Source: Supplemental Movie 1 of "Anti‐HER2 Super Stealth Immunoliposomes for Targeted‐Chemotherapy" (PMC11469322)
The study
The authors make PEG-coated liposomes as drug carriers and test them in cultured cells, zebrafish and rodents. Three kinds are compared: SL (no targeting), SIL (carrying trastuzumab Fab' fragments against the receptor HER2, each anchored by one phospholipid) and SSIL2 (the same Fab', with PEG anchored by two phospholipids).

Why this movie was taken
It is one of three live confocal movies following liposomes added to living cells. The cells are LINTERNA SK-OV-3, a green fluorescent version of the HER2-positive human ovarian cancer line SKOV3. Red is DiD, a dye labelling the liposomes. The file does not say which of the three liposome types is shown here. Single panel, 40x objective, 640 by 640 pixels, no scale bar. The printed clock runs from 00:00 to 23:00, read as hours:minutes (methods: imaging over 24 h); 346 frames make this about 4 min per frame. When liposomes were added relative to 00:00 is not stated.

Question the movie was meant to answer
Do the labelled liposomes interact with or enter the cells, and if so when and where?

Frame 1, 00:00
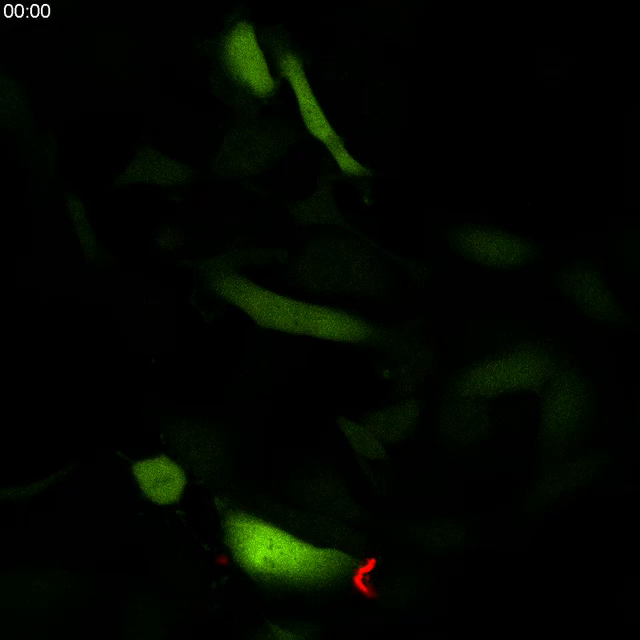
These are SKOV3 ovarian cancer cells, which carry abundant HER2, a receptor tyrosine kinase that signals by pairing with its relatives. HER2 has no known ligand and resists endocytosis; trastuzumab alone is taken in only to a limited extent, and what enters is quickly recycled [PMC7520337]. In HER2-rich breast cancer cells, trastuzumab-coated liposomes enter more than bare ones, and excess trastuzumab blocks them [PMC11077693], while a bare PEG coat discourages contact with cells. The experiment asks whether DiD-labelled liposomes stick to these cells and then enter; which liposome type is present is not stated.

At the start, most cells are attached and spread or spindle-shaped. One is rounded, with a dim, irregular band across its middle and fine beaded threads around it, so it is probably in mitosis, the band being chromosomes that exclude the fluorescent protein and the threads retraction fibres. The protein fills the cells at very different levels, through uneven expression or cell height relative to the focal plane. Small dark specks in the brightest cell are probably organelles or vesicles that exclude it.

DiD is almost entirely outside the visible cell bodies: a bright, bent patch abuts the tapered tip of the brightest cell, with a fainter spot near its other end. The patch is far larger than a single liposome, so it is probably an aggregate, or liposomes coating debris or the membrane of a dim neighbour. Contact is plausible here, but uptake is not yet shown.

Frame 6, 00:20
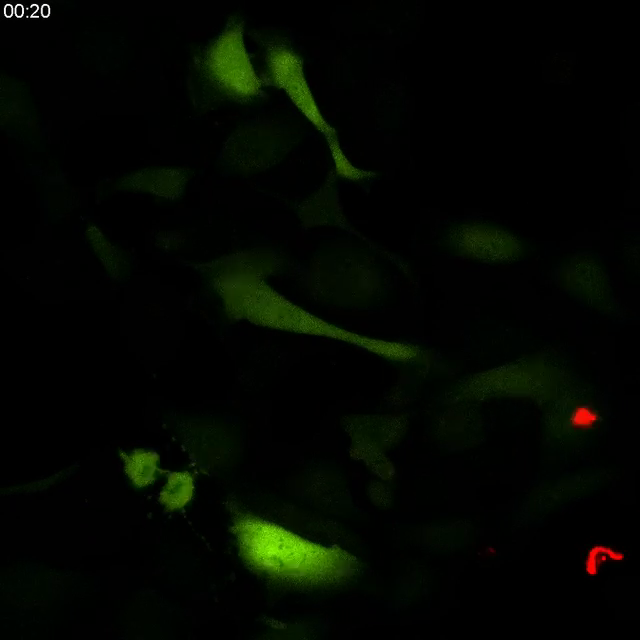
The rounded cell divides, which confirms that it was in mitosis. It stays round until 00:12, elongates by 00:16, and by 00:20 has pinched into two daughters joined by a thin bridge. An actomyosin ring normally drives this cleavage, after the spindle has separated the chromosomes. The dim centre in each daughter is probably chromatin excluding the fluorescent protein, and the beaded threads around the pair are probably the retraction fibres that hold a rounded cell to its substrate.

The central spindle-shaped cell stretches one end into a long process while its other end broadens, the kind of remodelling seen in crawling cells.

The large DiD patch leaves the brightest cell's tip within four minutes and then stays lodged elsewhere, so it was a drifting aggregate rather than stably bound liposomes or a neighbour's membrane. Other DiD clumps come and go between frames; one now overlaps a dim cell's edge, but neither stable binding nor uptake is shown.

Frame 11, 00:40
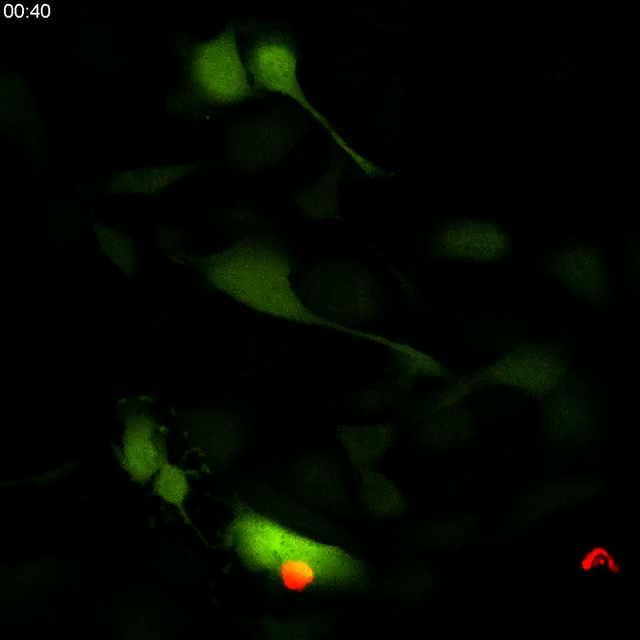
The two daughters are leaving mitosis and re-spreading. Both push out lobes and spikes by 00:24. One then flattens into a broad cell, while the other stays compact and extends a thin process toward the brightest cell, where a beaded thread lay before. This supports reading those threads as retraction fibres, which guide re-spreading in other cultured cells. Renewed adhesion and Rac-driven actin assembly probably power it. The dim centres fade, perhaps as nuclei reform and readmit the fluorescent protein, although flattening would also change the optical section. The daughters still touch, so abscission cannot be judged.

The central and uppermost spindle cells gather cytoplasm into rounder bodies while their processes thin with the tips still attached, suggesting contractile pull against adhesions.

The DiD clump at the dim cell's edge is gone by 00:24, so it had not bound stably. At 00:40 a large clump suddenly overlaps the brightest cell's margin. It is too big and abrupt for ordinary endocytosis, and more likely a drifting aggregate touching or passing over the cell.

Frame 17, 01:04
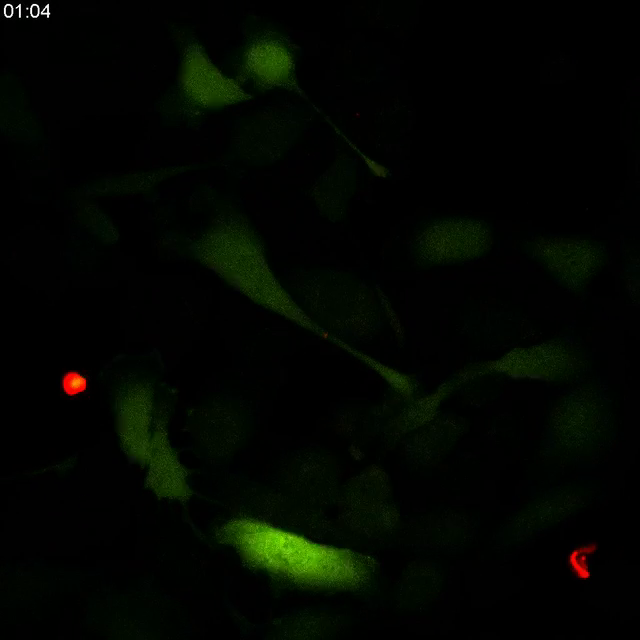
The second daughter now catches up in re-spreading. Still compact at 00:40, it widens by 00:48 and is broad and angular, with short spikes, by 00:56. Its sister pushes out a thin sheet with a brighter rim, probably an actin-driven lamellipodium, while most of the beaded fibres between and around them disappear. The pair remain in contact, so abscission is still unresolved.

The central cell's body lengthens into its process and the far tip draws back, suggesting that adhesion there is slipping or turning over. The uppermost cell's process thins further, but its tip holds.

The clump over the brightest cell is gone by 00:44, which supports passing contact over uptake. A new DiD body outside the cells at 01:04 also holds a core of fluorescent protein, so it may be a dead cell or shed bleb that took up the dye rather than pure liposomes. More telling is a tiny DiD speck on the central cell's process, in the same place at 01:00 and 01:04. It is the first good candidate for liposome binding, though two frames cannot separate surface attachment from internalisation. Faint DiD at a few dim cells' edges is too weak to interpret.

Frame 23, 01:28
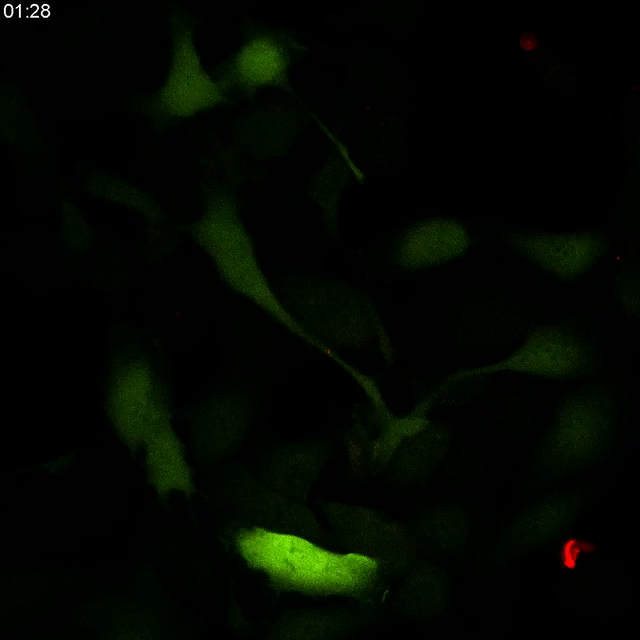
The speck on the central cell's process now looks like stable association: DiD stays there in every frame through 01:28 and shifts with the process as it swings and its far tip moves. Liposomes diffusing past would not do this. HER2 binding would explain it, but nonspecific adhesion would too, and a speck on so thin a process could be on the surface or in an endosome.

The brightest cell pulls in its end facing the daughters, while its opposite end develops a rounded lobe with a brighter rim, probably an actin-rich ruffle, suggesting polarisation away from them. The uppermost cell's long process shortens as its tip, which had held, draws back, so adhesion there is probably releasing. The daughters close the slit between them by about 01:16, and their boundary becomes hard to see; this is more likely close apposition than re-fusion, and abscission stays unresolved.

The large DiD body seen at 01:04 is probably swept across the culture: similar bodies lie progressively farther along one line at 01:08 and 01:12, the last against an oval cell's edge and again with a core of fluorescent protein, and it is gone by 01:16. This is transient contact by drifting material that may be cell-derived. The bent clump stays lodged away from the bright cells.

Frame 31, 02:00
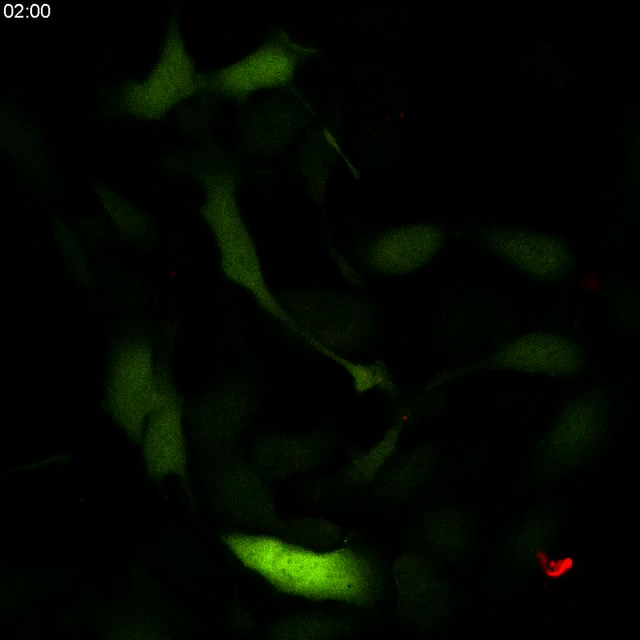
The central cell lets go of its neighbour's process. Their tips met in a shared, branched foot at 01:28. The central tip then narrows, puts out a side branch by about 01:48, and by 02:00 has pulled back into a compact knob, leaving the foot on the neighbour's process. Such a withdrawal probably combines adhesion turnover with actomyosin pull, while actin assembly drives the new branch.

DiD gives a second candidate for stable association: a speck appears on the neighbour's process by 01:40 and stays to 02:00, edging toward the foot. The central cell's own speck weakens but shifts toward its tip, where faint DiD remains. Membrane flow, transport in an endosome or movement of the processes could each explain this, so uptake is still open.

The uppermost cell's rounded body re-elongates, its thin process still anchored. The brightest cell loses its ruffle by 01:32. A boundary reappears between the daughters, supporting apposition over re-fusion. The bent clump flexes and turns nearby without entering any visible cell.

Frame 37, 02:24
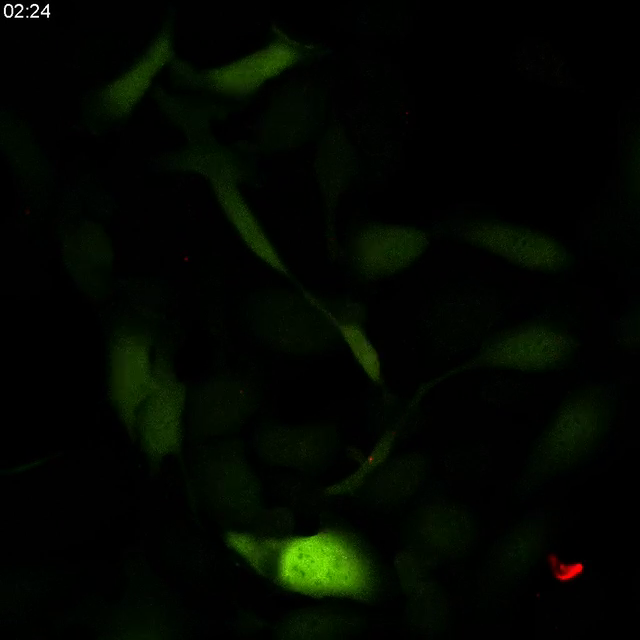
The brightest cell gathers its cytoplasm into a thick, rounded body at the end away from the daughters, leaving a dim, thin tail still attached. The shift is clear by 02:12 and nearly complete by 02:20, and suggests cortical contraction against a lasting adhesion. It could be early mitotic rounding, but nothing yet shows division. A small protrusion beside the dim neighbour extends around 02:08–02:12 and then shrinks.

The uppermost cell's long process, which had been holding on, vanishes between 02:04 and 02:08, leaving a stub that is then absorbed. Sudden adhesion failure with elastic and actomyosin recoil would explain that speed. The central cell's terminal knob becomes a swollen segment joined to the body by a thinning neck, so cytoplasm has probably shifted outward.

The DiD speck on the neighbour's process barely moves from 02:04 to 02:20, then lies closer to the foot at 02:24. If it is the same speck, its step along the process fits motor-driven endosomal transport, but surface movement remains possible. A large clump at that neighbour's body at 02:20 is gone by 02:24.

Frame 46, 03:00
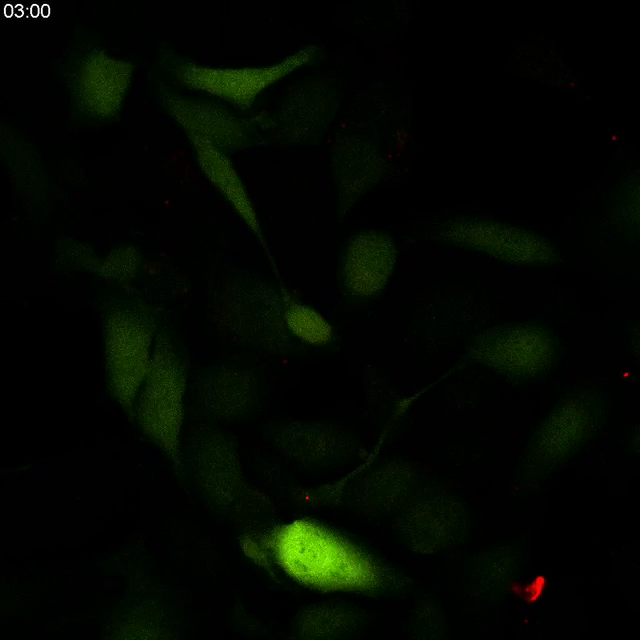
The DiD speck on the neighbour's process has travelled outward. Between 02:24 and 02:32 it leaves the thick part of the process and settles by the distal end, near the brightest cell, where a speck stays through 03:00. If it is the same speck, kinesin-driven transport in an endosome could do this, but internalised cargo more often heads inward, and surface movement with the membrane fits as well. Meanwhile the process thins and a small swelling forms nearer its cell body, so cytoplasm has probably drained or been redistributed.

The central cell's swollen end snaps back by 02:32 into a spiky knob, then smooths into an oval on a thread-thin neck, suggesting lost adhesion followed by cortical tension.

The brightest cell tapers again at the end away from its shrinking tail, which argues against the mitotic rounding I raised earlier. The daughters now lie side by side with a clearer gap, further supporting apposition over re-fusion, though a thin bridge could be hidden. Uptake remains unproven.

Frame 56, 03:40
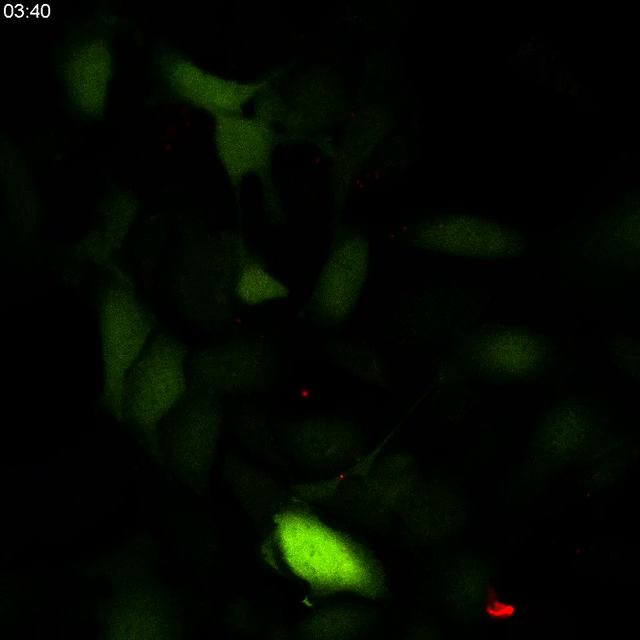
The central cell is pulling its cytoplasm into two places. Its main body shortens toward the uppermost cell and becomes a compact, angular mass, while a new arm grows beside the old process by 03:28 and a thin side branch is visible by 03:40. The oval end on its thread-like neck becomes pointed by 03:28 and then triangular, suggesting renewed local adhesion and actin-driven protrusion. The nearby oval cell elongates and extends a faint process.

The neighbour's process also redistributes: its mid-length swelling fades and the distal end broadens, so cytoplasm has probably moved outward. A DiD speck hovers there until 03:32, then lies farther back along the process at 03:40. If it is the same speck, this reversal weakens the case for steady kinesin-driven export; bidirectional endosomal transport or membrane movement fits better.

Several small DiD specks persist near the central cell's new branches from about 03:12–03:20, some shifting slightly. They could be on dim cells or the substrate, so uptake remains unproven.

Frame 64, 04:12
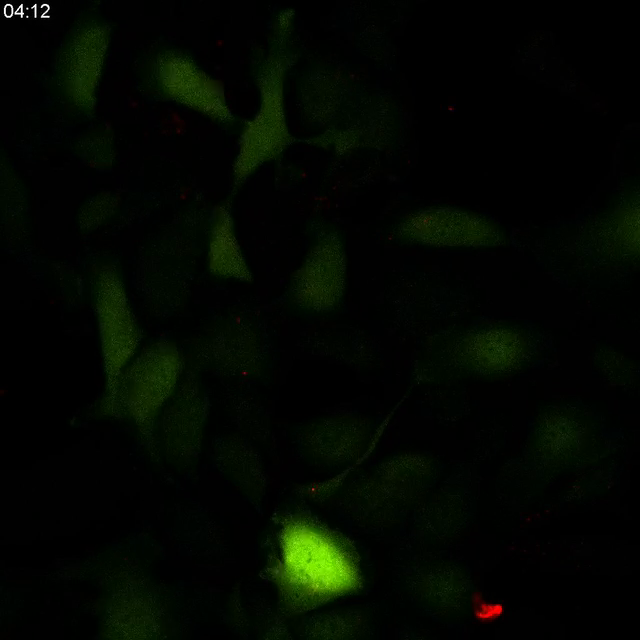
The central cell reverses its polarity. From about 03:48 its body drives a broad arm past the uppermost cell, and by 04:12 the arm is long, the newer arm on the opposite side has been absorbed, and the triangular end is drawn inward on a thickening neck. Actin-driven protrusion at a new front, with actomyosin hauling in the old end, would explain this.

The brightest cell shortens its tapered end and becomes triangular, putting a thin, uneven skirt around its margin. It is probably respreading rather than rounding.

On the neighbour's process, the DiD speck steps back toward the distal end between 03:44 and 03:56, then hovers there. A second reversal favours back-and-forth movement over directed export, but does not separate an endosome from a surface particle. Loose groups of DiD specks persist in the dim areas flanking the central cell; they could be endosomes in weakly fluorescent cells, though no cell outline confirms this. Larger clumps still come and go within a few minutes.

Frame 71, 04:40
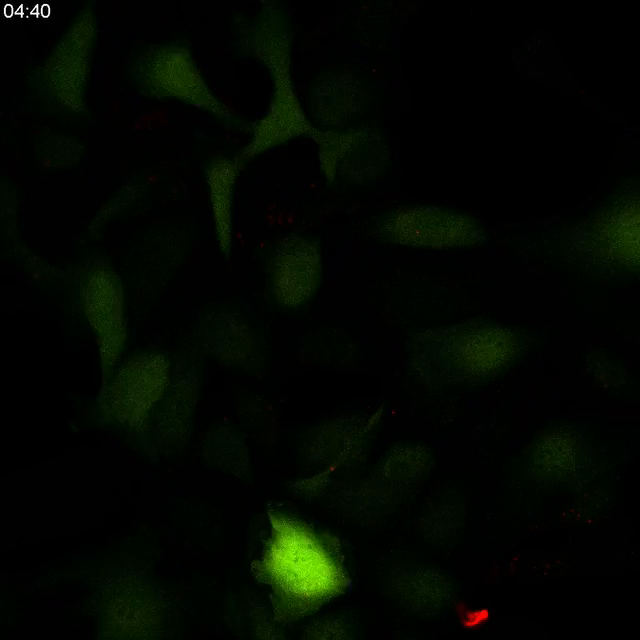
The neighbour's process loses its visible link to its own cell. The thread still reaches the cell body at 04:20, but from 04:24–04:28 it ends freely short of a blunt cell margin, so the process has probably been severed, or thinned below detection. Its DiD speck leaves the distal end by 04:16, lies farthest inward around 04:32, then slips partly back; this third reversal still fits bidirectional endosomal transport or a surface particle. A second speck sits by the newly free end from 04:28.

The brightest cell is respreading, as suspected at 04:12. Its thin skirt becomes a fuller fringe with folded edges, and a sharp horn stays anchored toward the neighbour's process. Actin-driven lamellipodia and ruffles on several sides, without one dominant front, would account for this.

The central cell stays stretched between competing anchors. Its triangular end sharpens into a long spike by about 04:24, probably as cortical tension pulls against a point adhesion, while its opposite arm remains extended. A pointed foot sharpens beside its body by 04:40, though this could belong to a dim neighbour.

The DiD group between the central and oval cells shifts while staying together, so a dim cell more likely holds it than fluid. Uptake remains unproven.

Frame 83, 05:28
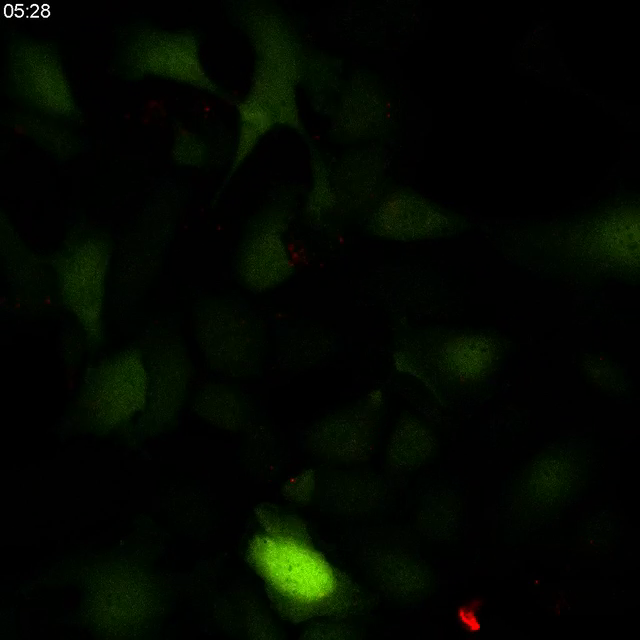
The central cell completes the retraction that began at 04:12. Its triangular end is drawn into the body as the neck thickens, and from about 05:12 the two form one tapered mass with a thin trailing tail. Actomyosin contraction against a still-attached tip would explain this.

The DiD group beside the oval cell is now the best hint of uptake. Loose specks gather into a tight cluster between 04:56 and 05:28, while the oval cell's edge becomes concave around it. A weakly fluorescent neighbour probably presses there and holds DiD in endosomes or lysosomes gathered near its nucleus, although surface clustering remains possible.

The neighbour's process, already without a visible link to its cell, now parts in the middle. The middle thins from about 04:48 and is gone by about 05:04, and the two halves draw apart into a small tip and a compact triangular piece with DiD at its edge or within it. Pulling back from both sides favours severing over loss of focus. The second DiD speck leaves the small tip and comes to lie by another dim cell.

The brightest cell replaces its ruffled fringe with smoother, broader sheets at opposite ends, continuing its respreading.

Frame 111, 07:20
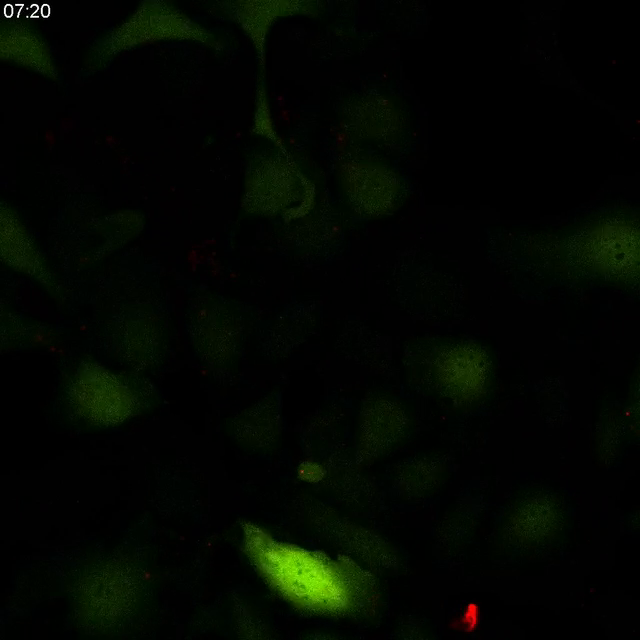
The DiD group beside the oval cell leaves as a unit, passing under or along that cell's tail near 05:40 and drawing away by about 06:04 while the oval cell heads the other way. It loosens and regathers but keeps together to 07:20, so a dim, migrating cell probably carries it. This strengthens the case for cell association; endosomes fit, but a surface cluster is not excluded.

The small DiD-bearing triangular piece of the neighbour's process remains isolated and rounds into a compact oval by 07:20. This is what cortical tension would do to an enucleate fragment cut from its cell, though a hidden connection is possible. DiD follows it throughout and finally lies within its outline, suggesting stable binding or internalisation before separation.

The central cell parts from the uppermost cell by about 06:16 and pulls its body away, with DiD specks beside its trailing edge. It leaves a long tail whose foot hooks around the oval cell, probably a lasting adhesion.

The brightest cell gives up its broad shape for a spindle with one tapered end and a thin ruffled sheet opposite, suggesting repolarisation.

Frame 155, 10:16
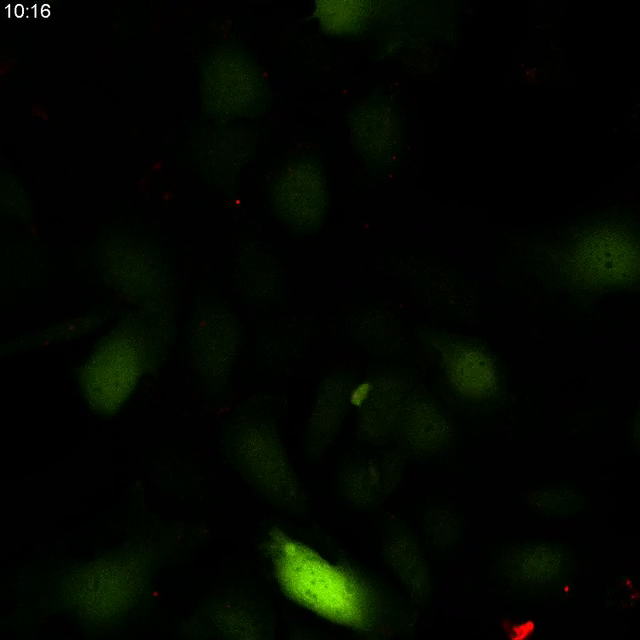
The central cell frees its long tail. The hooked foot releases from around the oval cell by 08:20, the tail straightens, then shortens and is absorbed by about 09:48 into the body, which now lies partly beyond the upper edge of the field and spreads a broad, ruffled sheet by 10:16. Gradual adhesion turnover with actomyosin pull fits this better than sudden recoil.

A DiD speck seen at the tail's tip around 08:24–08:56 belongs to another cell. It already lies at the edge of a dim cell by 07:32, before the tip arrives, and stays with that cell's pointed end after the tail leaves, through 10:16. This is a clear case of lasting association. DiD puncta also lie within the outline of a second oval cell between about 07:52 and 09:24, inside it or on its upper surface, and the migrating DiD group stays together.

The isolated fragment persists, which argues against prompt lysis. As it travels away from the brightest cell beside a dim cell, its outline shrinks by about two fifths and its fluorescent protein brightens by a similar amount, so its cytoplasm is condensing or rounding up rather than leaking. Its DiD spot is still clear at 08:48, then weakens through redistribution, defocus or engulfment.

The brightest cell loses its broad ruffle and extends a brief finger around 09:16–09:48, while its tapered end frays into threads, probably retraction fibres. Little DiD accumulates in it.

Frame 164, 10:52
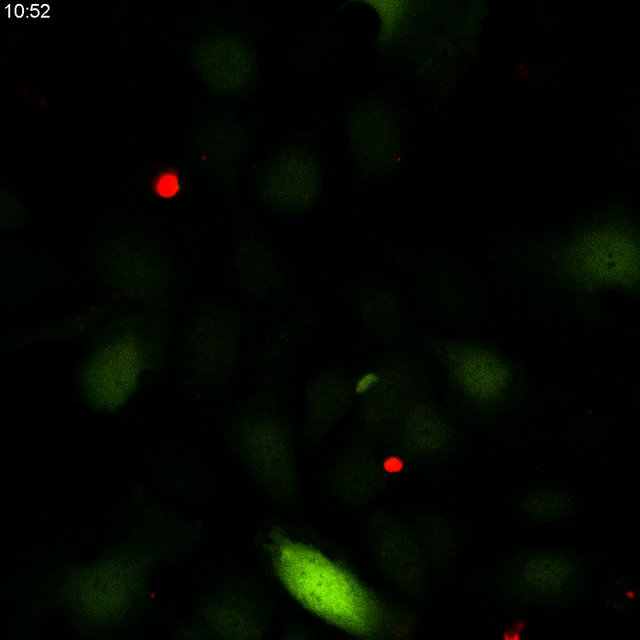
DiD-rich bodies drift past the cells rather than entering them. Two smooth, round bodies lie in the field at 10:48, one touching the brightest cell's frayed end. By 10:52 that contact is lost, and both lie displaced by similar distances in a similar direction, if they are the same two, which suggests fluid flow. They could be liposome aggregates or detached dead cells that absorbed this lipophilic dye; a lack of fluorescent protein would not exclude dead cells, which leak it.

The faint DiD group among the upper cells tells more. It is the group that left the oval cell hours before, and its loose specks still keep together through 10:48 with slight rearrangement, which fits endosomes in a dim migrating cell, though surface-bound particles remain possible. One round body then overlies it. Nearby, the DiD speck on the dim cell's pointed end seems to jump to that cell's body between 10:44 and 10:48. If it is the same speck, the tail's adhesion probably failed and recoil carried the bound DiD with it.

The brightest cell lengthens away from its frayed end, which remains anchored, probably by protrusion opposite a lasting adhesion. The DiD-bearing fragment persists, now slimmer, along a dim cell's border. The central cell, at the upper edge, withdraws sideways around a round, dim neighbour.

